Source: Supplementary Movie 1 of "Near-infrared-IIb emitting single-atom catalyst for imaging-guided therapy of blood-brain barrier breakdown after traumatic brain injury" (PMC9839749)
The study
The authors make silver telluride (Ag2Te) quantum dots carrying single manganese atoms (Mn/QD SAC). The dots emit near-infrared-IIb light (peak about 1690 nm) and are designed to scavenge reactive oxygen species. They are used to image, and to treat, the brains of mice after traumatic brain injury.

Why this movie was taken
It is the injured-mouse recording; Movie 2 is the healthy (sham) counterpart. A wild-type BALB/c mouse, about 8 weeks old, had a weight dropped on the right side of the head. About 3 h later, under isoflurane, 200 µL of Mn/QD SAC was injected into the tail vein while the head was filmed without craniotomy. Single greyscale view: brightness is quantum-dot emission beyond 1500 nm under 808 nm laser, reporting where the injected dots are. Exposure 150 ms per frame; the frame interval is not stated and no clock or scale bar is visible in the frames supplied. Left and right are not marked in those frames.

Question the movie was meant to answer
After injection, when and where does the signal appear in the head, and how do the two sides of the brain compare over time?

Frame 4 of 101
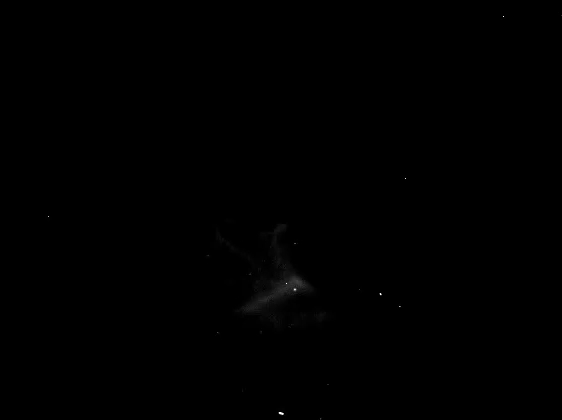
The system is the blood supply of an injured mouse brain, seen through intact scalp and skull. Dots injected into the tail vein travel through the right heart, lungs and left heart, then reach the head by the carotid and vertebral arteries. Blood crosses the cortical capillaries and drains through cortical veins into the dural sinuses. Normally, endothelial tight junctions keep particles like these inside the vessels. In other head-impact models, the blow tears vessels, opens this barrier within hours and can also reduce local flow, while damaged tissue produces reactive oxygen species. The movie therefore tests both delivery and retention: signal that passes through and fades would suggest flow within vessels, whereas signal that spreads and persists on one side would suggest leakage or trapped blood.

Label is only now reaching the head. The brightest structure, an oblique band, was absent in the first two frames and barely detectable in the third, so it marks arriving dots rather than background emission. Thin, branching tracks running from it look like vessels. The band could be a large vein or sinus, or a scalp vessel; pooled blood is less likely in something filling this fast, but one frame cannot separate these. The midline is not yet recognisable, so the hemispheres cannot be compared.

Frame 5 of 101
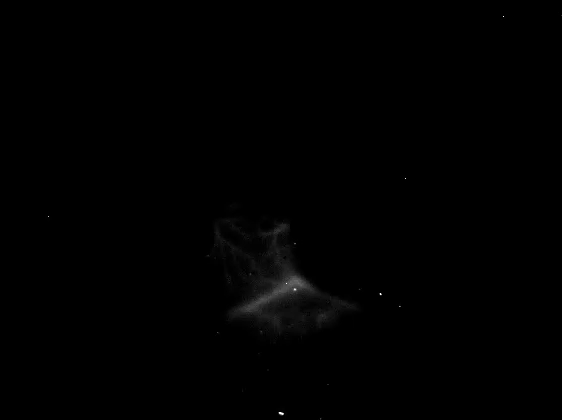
Labelled blood is now filling what are probably the brain's main venous drains. The oblique band has gained a second, thinner limb that extends down the other side from its apex, and a fainter track runs forward from that apex. This resembles the two transverse sinuses meeting the superior sagittal sinus, which makes pooled blood a less likely explanation for the band. If so, some dots have already crossed the capillaries and are returning in veins.

This layout gives a tentative midline along the forward track. Fine branching vessels have become clearer on one side of it, the side of the brighter limb, while the opposite hemisphere remains almost dark. Reduced or delayed flow after the impact could cause this, but uneven illumination, absorption by blood in the scalp, or naturally unequal sinuses could too. With left and right unmarked, the dark side cannot yet be called the injured one. Nothing so far requires leakage: the brightening is mostly along vessel-like paths, as expected during first filling.

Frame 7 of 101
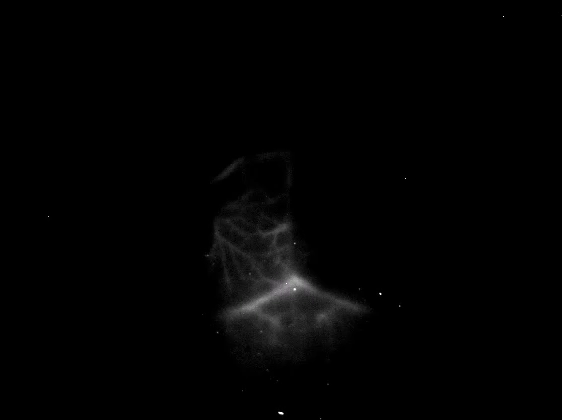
Labelled blood is now filling both transverse sinuses but still only one hemisphere's surface vessels. The limb that lagged is catching up, from under half to about 60% of the other limb's brightness, so part of the first difference was delay, although a lasting difference in sinus size or flow remains possible. A thin track now runs far forward along the midline, probably the superior sagittal sinus, and a vessel curves outward from its front end on the perfused side only, resembling a rostral rhinal vein, which in mice joins the front of that sinus (PMC4466257). Tissue behind the sinuses, probably over the cerebellum, glows on both sides.

The other hemisphere stays dark right up to the midline, even though the sinus behind it is lit. That sinus can fill from the shared confluence, so its signal does not show that its own hemisphere is perfused. The two-sided posterior signal makes uneven illumination less likely. Reduced or delayed cortical flow fits, but blood or swelling over that hemisphere could also hide its vessels, and the display shows background as pure black, so weak signal could be cut off. There is no sign of one-sided leakage yet.

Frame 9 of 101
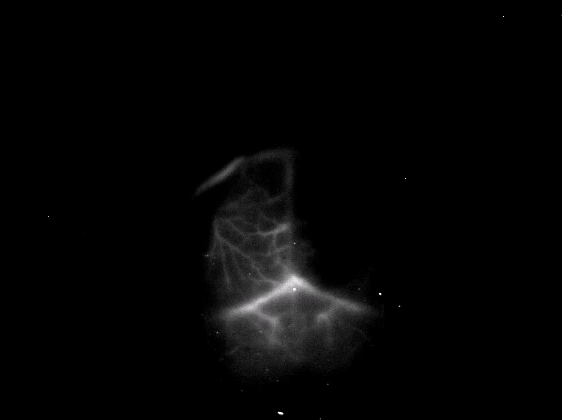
Dots keep arriving faster than they leave, so labelled blood is still building up in the veins rather than washing out. Signal rises along the same paths: the confluence and transverse sinuses strengthen, the sagittal sinus looks fuller toward the nose, and the rostral vein becomes traceable farther outward. That could be labelled blood advancing along the vein, or its dim end becoming detectable. Behind the sinuses, paired branches sharpen on both sides, so posterior drainage is receiving label bilaterally, though the sinus on the dark side stays at about 60% of the other's brightness and has stopped gaining on it.

Most of the dark hemisphere still shows no cortical vessels, while the other's network gains contrast. A faint patch does now extend across the midline just ahead of the confluence, with a weaker haze beside the lateral sinus. Slow filling of marginal cortex is plausible, but scattered sinus light or early leakage could look similar. A brief filling delay is becoming less likely than markedly reduced flow or overlying blood that hides the signal.

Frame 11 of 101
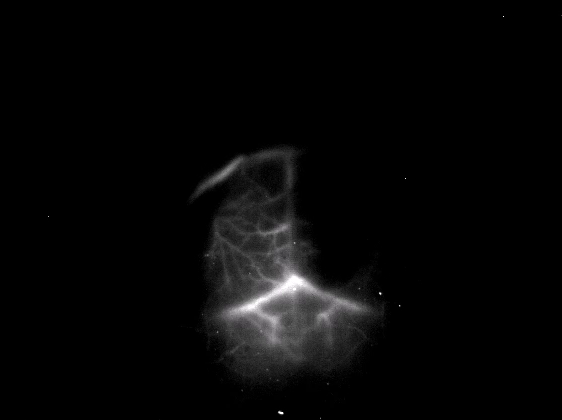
The brain's arterial side is nearing its first-pass peak while blood is still collecting in its outflow. On the perfused side, the trunk at the lateral edge hardly brightens, and the branches fanning from it gain about a quarter over this interval, more slowly than before. The transverse sinuses gain about a third, and the rostral vein's outer part nearly doubles and can be followed farther outward. The sinuses pool blood from a large volume of brain, including deep regions, so they can keep rising after surface vessels near a plateau. A faint glow between those vessels may be label in capillaries too small to resolve, although scattered light would look similar.

Behind the sinuses, branches and fine side vessels gain contrast on both sides, so hindbrain perfusion or drainage continues bilaterally. Most of the opposite hemisphere remains without visible vessels. The patch across its midline brightens by roughly two-thirds, faster than the confluence, but stays at the margin, which suits slow marginal filling or scatter from the brightening sagittal sinus; leakage would need signal that persists or spreads away from vessels.

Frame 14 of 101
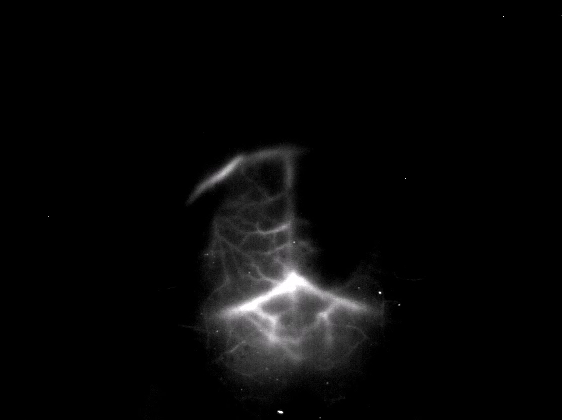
The brain's circulation is probably moving from its arterial into its venous phase as the densest part of the bolus passes downstream. On the perfused side, branches fanning in from the lateral edge have dimmed by about an eighth, and the cortical vessels near the midline have just passed their maximum, while the confluence, transverse sinuses and rostral vein keep brightening. The fan's position suggests middle cerebral artery branches, so the slowing seen there before now looks like arteries reaching their peak and clearing while veins stay filled; a change in focus could soften fine branches, but would not explain the simultaneous venous rise.

Behind the sinuses, probable cerebellar veins strengthen on both sides, and a faint connection now links them across the midline. Fine tracks also appear outside the brain outline on both sides, possibly scalp or ear vessels filling late.

The dark hemisphere shows neither arterial filling nor later venous drainage, except at its margins. A short delay is therefore harder to sustain, although overlying blood could still hide flow. The patch beside the midline brightens by half, in step with the sinuses, but barely spreads, giving no clear sign of leakage.

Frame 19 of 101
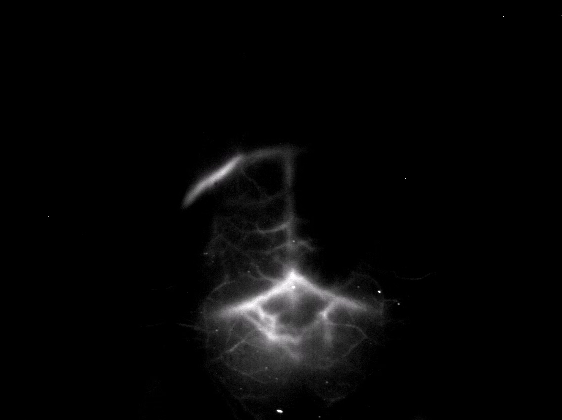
The brain's first-pass venous phase has peaked, and washout is beginning. The confluence and transverse sinuses reach their maximum about frame 16 and then dim slightly; the rostral vein's outer limb peaks about a frame later and is also starting to fall. The lateral arterial fan loses more than half its brightness and the cortical veins somewhat less. Less-labelled blood is probably replacing the densest bolus, as expected if most dots remain inside flowing vessels on the perfused side. A general loss of illumination is unlikely, because tissue behind the sinuses toward the neck keeps gaining signal and fine vessels sharpen at the head's margins. These are probably scalp, ear-base or neck vessels with slower filling.

The patch just across the midline now resolves into a small branching vessel as the surrounding glow fades, making leakage a weaker explanation there. It peaks with the sinuses, so it belongs to the brain's own venous timing rather than to slow superficial filling. A thin arc also appears near the dark side's lateral sinus, with a counterpart opposite, so it is probably superficial. The rest of that hemisphere remains dark through arterial and venous passage, favouring severely reduced flow or masking over a brief delay.

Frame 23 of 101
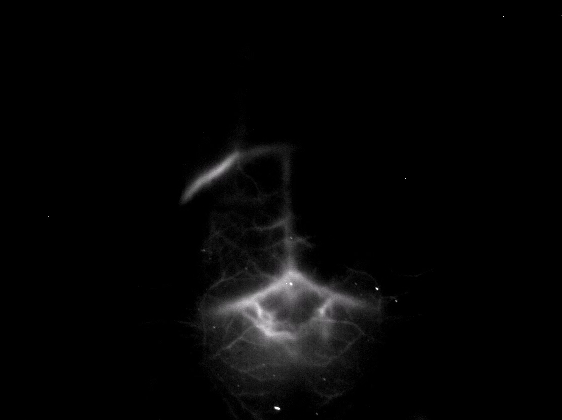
The brain's venous washout continues, now slowing as the bolus mixes into the circulating blood. The confluence and transverse sinuses lose about a quarter of their brightness, most of it early in this interval, yet remain well filled, as expected if recirculating dots keep the blood labelled. A brief blur that recovers in the next frame is probably breathing movement, so it is not part of this decline. The rostral vein's outer limb is dimming too. The lateral arterial fan, which led the sinuses on the way up, has already stopped falling while they still decline, so arteries again run ahead of veins.

Meanwhile, thin arcs ahead of the transverse sinuses hold or gain contrast, and a very faint track appears forward of the rostral vein's bend, toward the nose. These probably belong to slower-filling superficial or facial vessels, so a uniform loss of illumination does not explain the sinus fall.

The small vessel across the midline fades with the sinuses without spreading, which argues against leakage there. The rest of that hemisphere stays dark, with no late filling even as the opposite side clears.

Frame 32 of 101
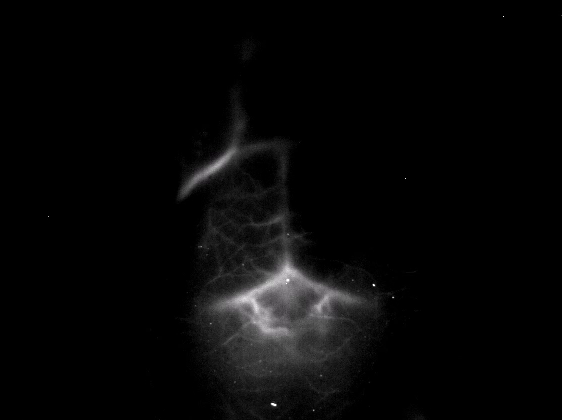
Labelled blood is returning to the brain for a second, smaller pass. The sinuses dim to a trough around frames 26–27 and then brighten by about a fifth, while the lateral arterial fan, which turned upward first, roughly doubles. This order, artery before vein, fits recirculation of a mixed bolus; a steadier or sharper view would not raise arteries so much more than sinuses, although the head does settle during this interval and may contribute.

The slower extracranial circulation is filling too. A track running from the rostral vein's bend toward the nose brightens steadily, and a separate faint patch appears still farther forward. In mice the rostral rhinal vein connects through the frontal bone with the superficial temporal vein, which begins at the inner corner of the eye (PMC4466257). The bright outer limb is therefore probably that extracranial vein, carrying facial as well as brain blood; flow direction is not visible. Behind the sinuses, a diffuse glow grows by about a third or more on both sides, probably from capillary filling in neck muscle or scalp. Being bilateral, it is weak evidence for injury-related leakage.

The opposite hemisphere still shows no late filling or spreading signal beyond its margins.

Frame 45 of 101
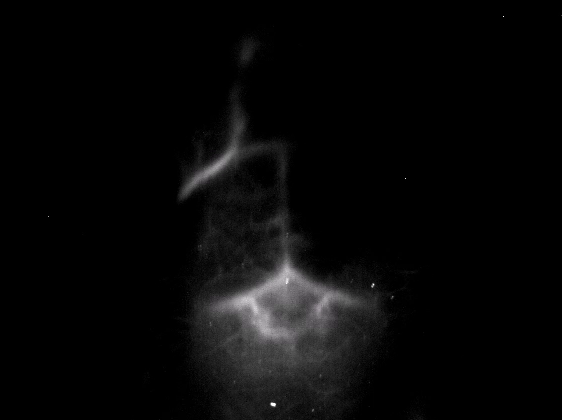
The second pass has levelled off and the brain's veins are approaching a steady state, while slower facial and neck tissues still fill. The confluence and sinuses change by only a few per cent apart from breathing blur. The lateral fan and cortical veins ease by about an eighth to a sixth after their second maximum; the current frame's breathing blur exaggerates this but does not account for all of it. Meanwhile the patch at the far end of the nasal track triples, the track itself brightens by almost half, and short, curling tracks appear just outside the rostral vein's outer limb, probably small facial or periorbital vessels. The diffuse glow behind the sinuses grows by about a quarter on both sides, and more toward the neck, again suggesting slow tissue filling rather than injury-specific leakage.

The facial filling has no visible counterpart on the dark side. If these vessels are extracranial, the deficit reaches beyond cortex, so reduced cortical flow alone would not explain it; swelling, overlying blood, wider vascular damage or uneven forward illumination remain possible. The dark hemisphere still gains no signal beyond its margins, so there is no visible delayed filling or leakage.

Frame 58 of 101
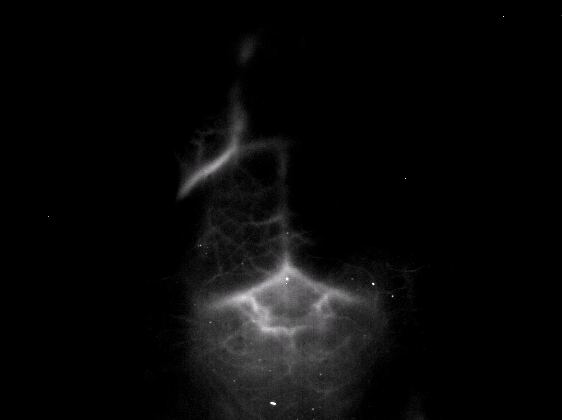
The brain's veins are now in a near-steady circulation, with well-mixed dots passing through repeatedly, while surrounding tissues go on filling. Once the breathing blur clears, the sinuses and cortical veins change little, so dots are leaving the blood only slowly on this timescale. The cortical veins stay crisp on the perfused side, with no spreading haze between them, so most dots there are probably still inside vessels. Behind the sinuses, the glow grows by another fifth to a third on both sides, and more toward the neck, even as fine vessels re-emerge there, so blur does not explain it; blood in muscle and scalp capillaries, or slow passage out of their leakier vessels, would. Curling facial vessels and branches at both ear bases also strengthen steadily.

A barely detectable patch appears at the nose on the dark side, about one-hundredth as bright as its opposite, so some label reaches that side far forward. At a plateau, brightness depends more on labelled blood volume than on arrival speed, so merely slow cortical flow should have begun filling the dark hemisphere by now. Its continuing darkness favours near-absent inflow, or masking by blood or swelling. The small vessel beside the midline persists without spreading, so leakage there remains unsupported.

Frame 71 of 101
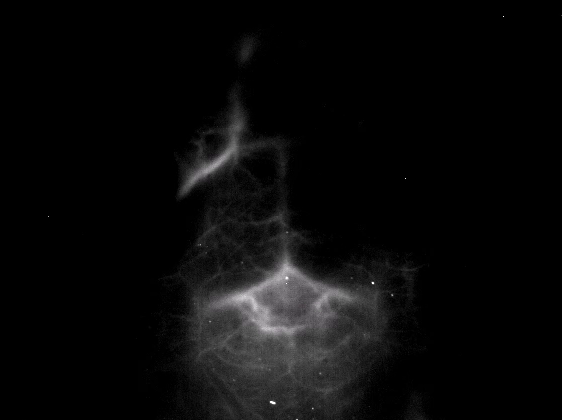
Blood is filling the head's superficial vessels while the brain's outflow stays near its plateau. The confluence and the perfused side's sinus dim by no more than about a twentieth, most of it a mild blur in the current frame, so most dots probably remain in circulation. Signal around both ear bases roughly doubles, and fine branches emerge there and along the sides of the neck. This is better explained by slow filling of scalp, ear and neck vessels than by focus: a fixed bright fleck near the dark-side ear keeps its size across these frames, apart from the breathing blur, and the sagittal sinus does not broaden. The bilateral glow behind the sinuses grows more slowly than before.

On the perfused side, one newly clear track runs from the lateral cortical network toward the ear base, so some vessels I called cortical may lie in the scalp. On the opposite side, superficial branches beside the rear sinus are also labelled, so blood and excitation light reach that margin. Ahead of it the hemisphere stays dark, with no late filling or spreading haze, leaving absent inflow and masking unresolved.

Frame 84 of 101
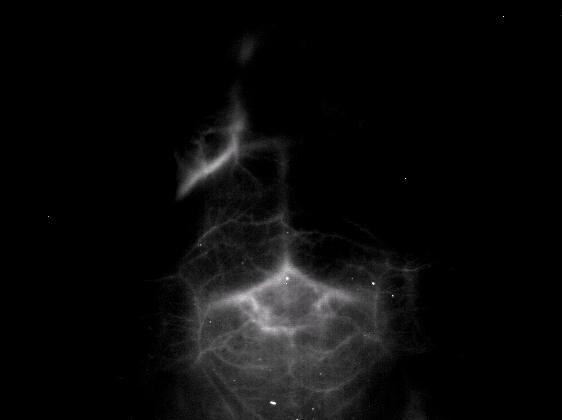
Slow filling has now reached vessels over the rear of the dark hemisphere, probably in the scalp. From about frame 73 a thin line emerges just ahead of the small branching vessel beside the midline and becomes traceable outward almost to the ear base, and a fainter, separate track appears ahead of it. The two neighbours behave differently: the small vessel filled and washed out with the brain's veins, whereas this line was undetectable until now. It roughly mirrors one that is strengthening on the perfused side and seems to continue from it across the sagittal sinus, which fits a superficial network better than cortical veins.

Ear-base signal rises by about half on both sides while the sinuses barely change. A fixed bright fleck stays the same size, so filling explains these vessels better than a shift of focus. They stay thin and without haze, so they are not evidence of leakage.

Their visibility shows that light reaches the surface there, weakening dim illumination as the cause of darkness at the rear. Blood or swelling beneath these vessels could still hide cortex, and absent cortical inflow remains possible. The forward hemisphere stays dark, but a very faint patch appears over the dark side of the face, far dimmer than its opposite.

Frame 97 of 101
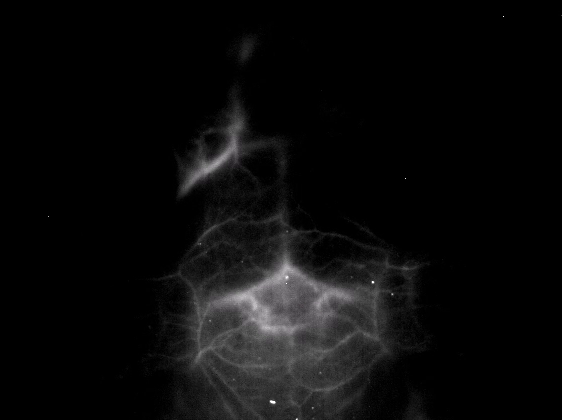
Blood continues to fill a finer vessel network over the rear of the dark hemisphere, while the brain's circulation stays near steady. The crossing line becomes continuous to the ear base and roughly doubles in contrast, with thin side branches forming loops behind it and a faint twig running forward near the midline. The gain was already under way before a breathing blur, steps up in the few frames after it, and then continues more slowly. The step suggests that breathing slightly repositioned the head, but a fixed bright fleck does not sharpen and ear-base signal rises by about a fifth on both sides, so slow superficial filling remains the better explanation for most of it. The current frame is itself softened by breathing.

The sinuses and outer rostral limb barely change apart from this blur, suggesting that most dots are still circulating, and the bilateral glow behind the sinuses is levelling off. The new branches stay thin, with no spreading haze, so leakage remains unsupported. Forward of this superficial network, the hemisphere stays dark even at this late plateau. Severely reduced inflow and masking by blood or swelling both remain possible; brightness alone cannot separate them.

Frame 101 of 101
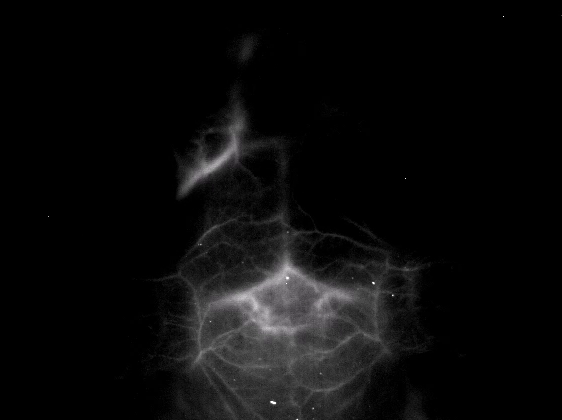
The head ends the recording with the brain near a steady circulation: the sinuses, rostral vein and facial tracks are almost unchanged once the breathing blur clears. On the dark side, the forward twig joins the crossing line and the loops behind it are distinct again; the crossing line still gains a little after the blur, as its slow filling tails off.

Across the movie, label filled one hemisphere's vessels and the sinuses, peaked in arteries and then veins, partly washed out, returned in a smaller second pass and persisted as recirculating blood, while facial, ear and neck tissue filled slowly. The other hemisphere stayed dark except for marginal vessels: a small one beside the midline that kept the brain's venous timing, and later ones that are probably scalp. If this is an unmirrored view from above, the dark side is the animal's right, the impacted side.

A lasting deficit fits severely reduced inflow, or blood and swelling hiding the cortex. No one-sided haze spread from vessels, so leakage is unsupported here, though hidden or later leakage remains possible. In the sham counterpart, both hemispheres fill almost together, so one-sided darkness is not usual for this view. Brightness reports where dots are, not whether they scavenge reactive oxygen species.

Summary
Blood carries the injected dots through the heart and lungs to the head, across brain capillaries and out through cortical veins and dural sinuses. Times are frame numbers because the frame interval is unknown. Label was absent in frames 1–2 and faint at frames 3–4. By frames 5–7 it marked the probable sagittal and transverse sinuses and one hemisphere's surface vessels. A lateral fan, probably arterial, peaked near frame 11, the sinuses at frame 16 and the rostral vein's outer limb at frame 17. Washout reached a trough near frame 21 in the fan and frame 27 in the sinuses. A smaller second rise by about frame 32 fits recirculation, followed by a near-steady plateau in the brain's veins. Signal over the whole head nevertheless about doubled after frame 26, because facial, ear, scalp and neck tissue filled slowly. Facial tracks filled from about frame 20–23 on the perfused side. Thin vessels over the rear of the other hemisphere emerged from about frame 73; they are probably scalp vessels filling late, since a fixed surface fleck did not sharpen. Most of that hemisphere stayed dark throughout. No haze spread from vessels there, so leakage was not evident.

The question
The movie largely answers this in relative time. Signal appears first near the sinus confluence and in nearby vessels (frames 3–4), then in one hemisphere and both transverse sinuses (frames 5–11). The opposite hemisphere shows neither early filling (frames 7–14) nor late filling (frames 19–101), apart from a small vessel beside the midline with brain-like venous timing and later, probably superficial vessels. Signal behind the sinuses is bilateral. In the sham movie both hemispheres fill within about a frame of each other and peak together (frames 12–13), so the asymmetry is not a fixed feature of the view. The dark side would be the impacted right if this is an unmirrored view from above, but sides are unmarked. Seconds cannot be assigned. Severely reduced inflow is plausible: in another closed-head mouse model arterioles and capillaries narrowed and slowed for up to 6 h (PMC7077429), though that milder change alone would hardly erase a hemisphere. Blood or swelling could hide perfused cortex, and the black display floor cuts off weak signal. One injured and one sham mouse cannot establish cause.

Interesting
1. The forward deficit extends beyond cortex. The outer limb, probably the superficial temporal vein (PMC4466257), and the nasal track have no visible match on the dark side; only very faint nose and face patches appear (frames 58–101). The sham's outer limbs also fill at different times, but both are bright by frame 26, so early one-sidedness there is normal and lasting absence is not. Extracranial vascular damage, overlying blood or swelling could explain it; confidence is moderate. Laser speckle imaging of the face, a reflectance image and vessel casts would test it.

2. Two circulations meet at the dark side's rear margin. A small vessel beside the midline peaks and washes out with the sinuses (frames 14–23), while a separate line just ahead of it appears only after about frame 73. Scalp flow may survive, together with a strip of brain or dural drainage, while the cortex beyond is unperfused or hidden. I am fairly confident that the vessels differ, but not of the cause. Scalp retraction, perfusion MRI and histology would separate these.

3. The dark side's transverse sinus fills without visible cortical filling ahead of it, at about 60% of the other's brightness (frames 7–11). Shared drainage through the confluence, or cerebellar and deep veins, may supply it. Confidence is moderate; photoacoustic or two-photon imaging could map flow direction.

